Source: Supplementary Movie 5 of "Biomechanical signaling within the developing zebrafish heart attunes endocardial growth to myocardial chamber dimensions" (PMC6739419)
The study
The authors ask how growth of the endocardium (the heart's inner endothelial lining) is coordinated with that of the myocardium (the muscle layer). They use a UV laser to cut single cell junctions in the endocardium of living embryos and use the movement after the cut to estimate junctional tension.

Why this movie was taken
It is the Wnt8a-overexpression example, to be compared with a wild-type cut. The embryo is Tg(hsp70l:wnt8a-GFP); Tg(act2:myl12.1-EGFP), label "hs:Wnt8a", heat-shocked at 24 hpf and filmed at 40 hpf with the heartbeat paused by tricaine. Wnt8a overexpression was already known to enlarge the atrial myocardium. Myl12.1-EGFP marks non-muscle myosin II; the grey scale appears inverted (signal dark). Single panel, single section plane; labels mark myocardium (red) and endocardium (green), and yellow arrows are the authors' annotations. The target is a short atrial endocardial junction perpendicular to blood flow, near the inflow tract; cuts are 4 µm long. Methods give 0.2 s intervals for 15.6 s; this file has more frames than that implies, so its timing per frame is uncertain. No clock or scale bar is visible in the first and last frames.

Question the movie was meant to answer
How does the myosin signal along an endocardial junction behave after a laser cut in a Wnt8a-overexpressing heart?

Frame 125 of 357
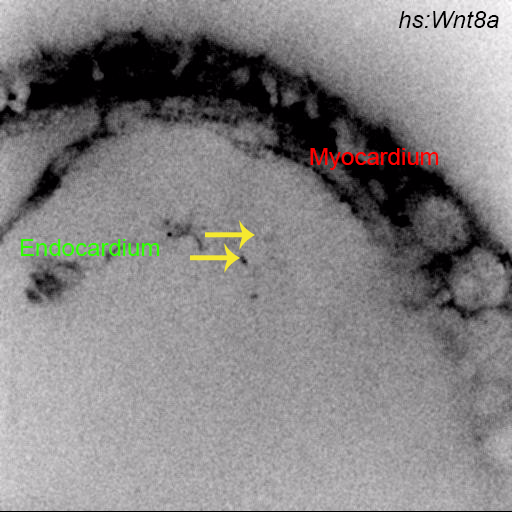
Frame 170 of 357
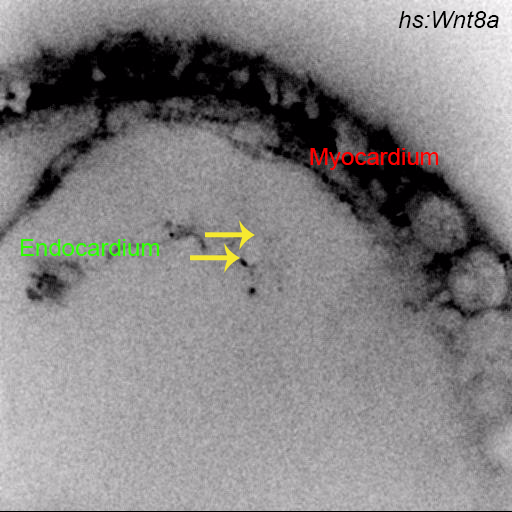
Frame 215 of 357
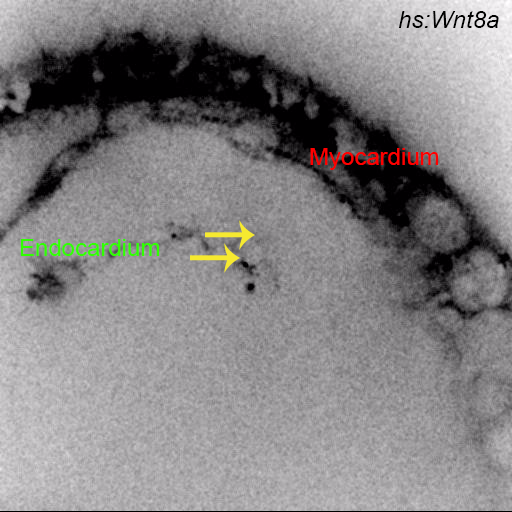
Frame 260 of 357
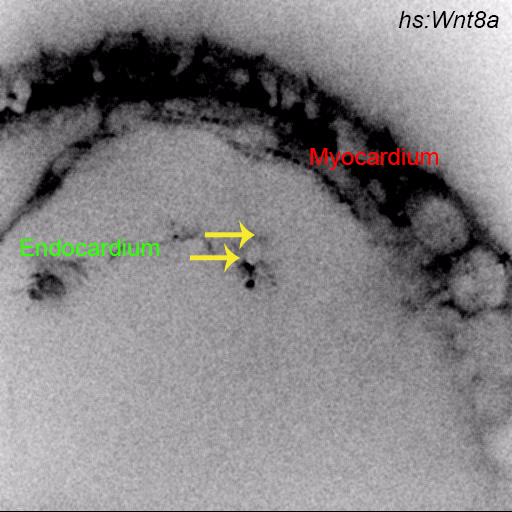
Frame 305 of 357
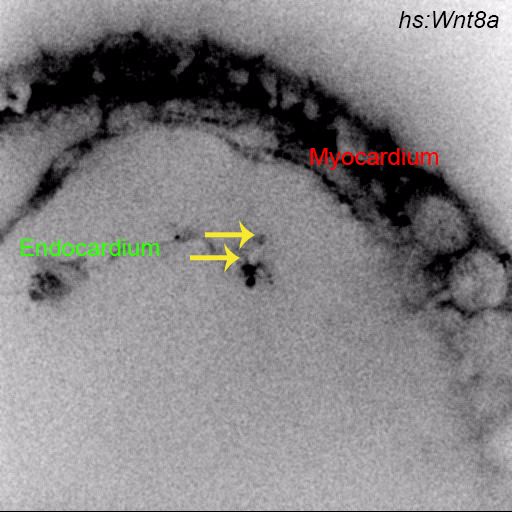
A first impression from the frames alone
After recoil fades, a discrete myosin focus travels to the cut end and fuses into a mass denser than anything seen in this endocardium before the cut. Frames show a delayed second phase. The spot stays nearly still during most of the recoil, then darkens, moves toward the stump, gains a neck and merges with it by about frame 305. The final block is much denser than the original junction. Passive recoil predicts decelerating separation of the ends, not delayed convergence with gain of signal. Inference: the cut may trigger local actomyosin recruitment and shortening of an adjoining border, so later displacement would report wound contractility as well as resting tension. Slackening of the border or a sloping border sliding through the plane remains possible. The wild-type example reportedly also ends with one-sided myosin, so this need not be a Wnt8a effect.

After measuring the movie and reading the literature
Heart-lining myosin clumps beside one laser cut
In one of four filmed laser cuts in the inner lining of living fish hearts, a nearby spot of the motor protein myosin brightened, slid to the cut end and joined it in a dense clump within about a minute; whether this is a contraction or tissue sliding into the imaged plane was not tested.

The tests that would show contraction - myosin summed over depth, a membrane marker, sham pulses, an inhibitor - cannot be run on these files. What follows is one clear event in 1 of 4 cut movies.

That event is real in the imaged plane. Before the cut a faint myosin spot lies below the target junction. After the flash it stays put for about 4 s (at 0.2 s per frame), then darkens and moves toward the lower stump at nearly steady speed while the stump darkens and creeps down. They share a neck by frame 275 and are one body by frames 305-350. Signal around the wound first falls to 63% of its pre-cut level, then climbs to about five times it, in clipped display grey levels.

Whole-field faults do not explain it: the round cell, myocardium and pillar look the same at start and end, and drift is about half a pixel. The endocardium itself changes. A cluster to the left loses over half its signal and its pattern shifts toward the wound, though its darkest dot does not move.

The other cuts give limited support. Wild type gains signal on one side and its puncta sharpen into a string; some features move inward, but the main cluster and the tracked stump do not, nothing fuses at the cut end, and its background box also rises. The cdh5 morphant only partly regains its pre-cut signal, and the nkx morphant loses most of it as the stump leaves the plane.

I favour a delayed local contraction, at about even odds, because of the delay, the steady approach from both sides and the gain beyond what the left cluster lost. Tissue tilting into the plane is a serious rival: the nkx movie shows that such motion occurs. New recruitment of myosin, its trigger and any role of Wnt8a are untested.

The consequence for tension values is weaker than the first reader proposed. The paper uses the initial slope and excluded cuts with an immediate wound response. Fig. 4c matches the wild-type movie at 0.2 s per frame by eye; at that rate most of the convergence falls after the paper's 15.6 s window. The text and Fig. 4 do not describe it; the images of Supplementary Figs. 4 and 7 were not seen, only their legends.

Opening followed by actomyosin contraction is known in fly epidermis, and UV-released calcium contracts fly cells within a minute. New here is only the tissue, in one embryo.

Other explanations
1. Released, curved tissue slides or tilts into the plane (about 35%). For: left cluster fades as the mass appears; a sloping border crossing a fixed plane also looks like a moving, darkening spot; the nkx stump fades from view and new endocardial shapes appear in WT. Against: the mass is compact, and darker than the one endocardial cluster boxed before the cut. Not excluded.
2. Passive shortening of a slackened border, with existing myosin condensing (about 12%). For: a freed border can shorten. Against: onset is delayed and speed near-constant for about 20 s; a lagging viscous link could still produce that.
3. Whole-field drift, refocus, gain change or laser autofluorescence (under 3%). Against: stable references; the spot precedes the cut and grows for 55 s.
4. A Wnt8a effect: cannot be tested with one movie per genotype. WT shares the signal gain but not the fusion.

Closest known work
Nearest opened: PMC3994776 (passages). Laser wounds in fly epidermis gape, then actomyosin cable and myosin pulses shrink junctions. Same: opening, then contraction. Differs: many-cell wound, minutes; the authors report no myosin accumulation at the shrinking junctions of wound-edge cells.
PMC6893293 (opened, passages): UV uncaging of calcium in fly epithelium; ROCK-dependent myosin II activation and cortical recruitment, contraction within a minute after a lag of many seconds. Same: time scale. Differs: no cut, trigger known.
PMC12848307 (opened, passages): laser cuts of zebrafish endothelial actin; the passages read report recoil only.
PMC10366990 (opened, passages): recoil protocol; no second phase in the passages.
PMC12516192 (abstract only): wound lysate and nucleotides make Xenopus epithelium contract.
Antunes 2013, PMC3718973: not available, known from its title only; could be closer than any of these.
Left as new: only the setting, one endocardial border after a single-junction cut in one embryo. Nothing on this turned up in 10 searches.

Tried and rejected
Whole-field drift, focus, gain, frame repeats: rejected. Supply from the left cluster alone: too small. Far-left clump track: discarded, about 5 px of drift before the cut and beside a label. Wide-box integrals: superseded, boxes included other tissue. WT integrals: weak, since the fixed threshold also measured shaded background. Fig. 4d to Movie 5 match: unresolved. Microns: not given, no reliable pixel size. The earlier version counted WT as a clear repeat and cdh5 as a weak gain; both were too generous and are corrected.

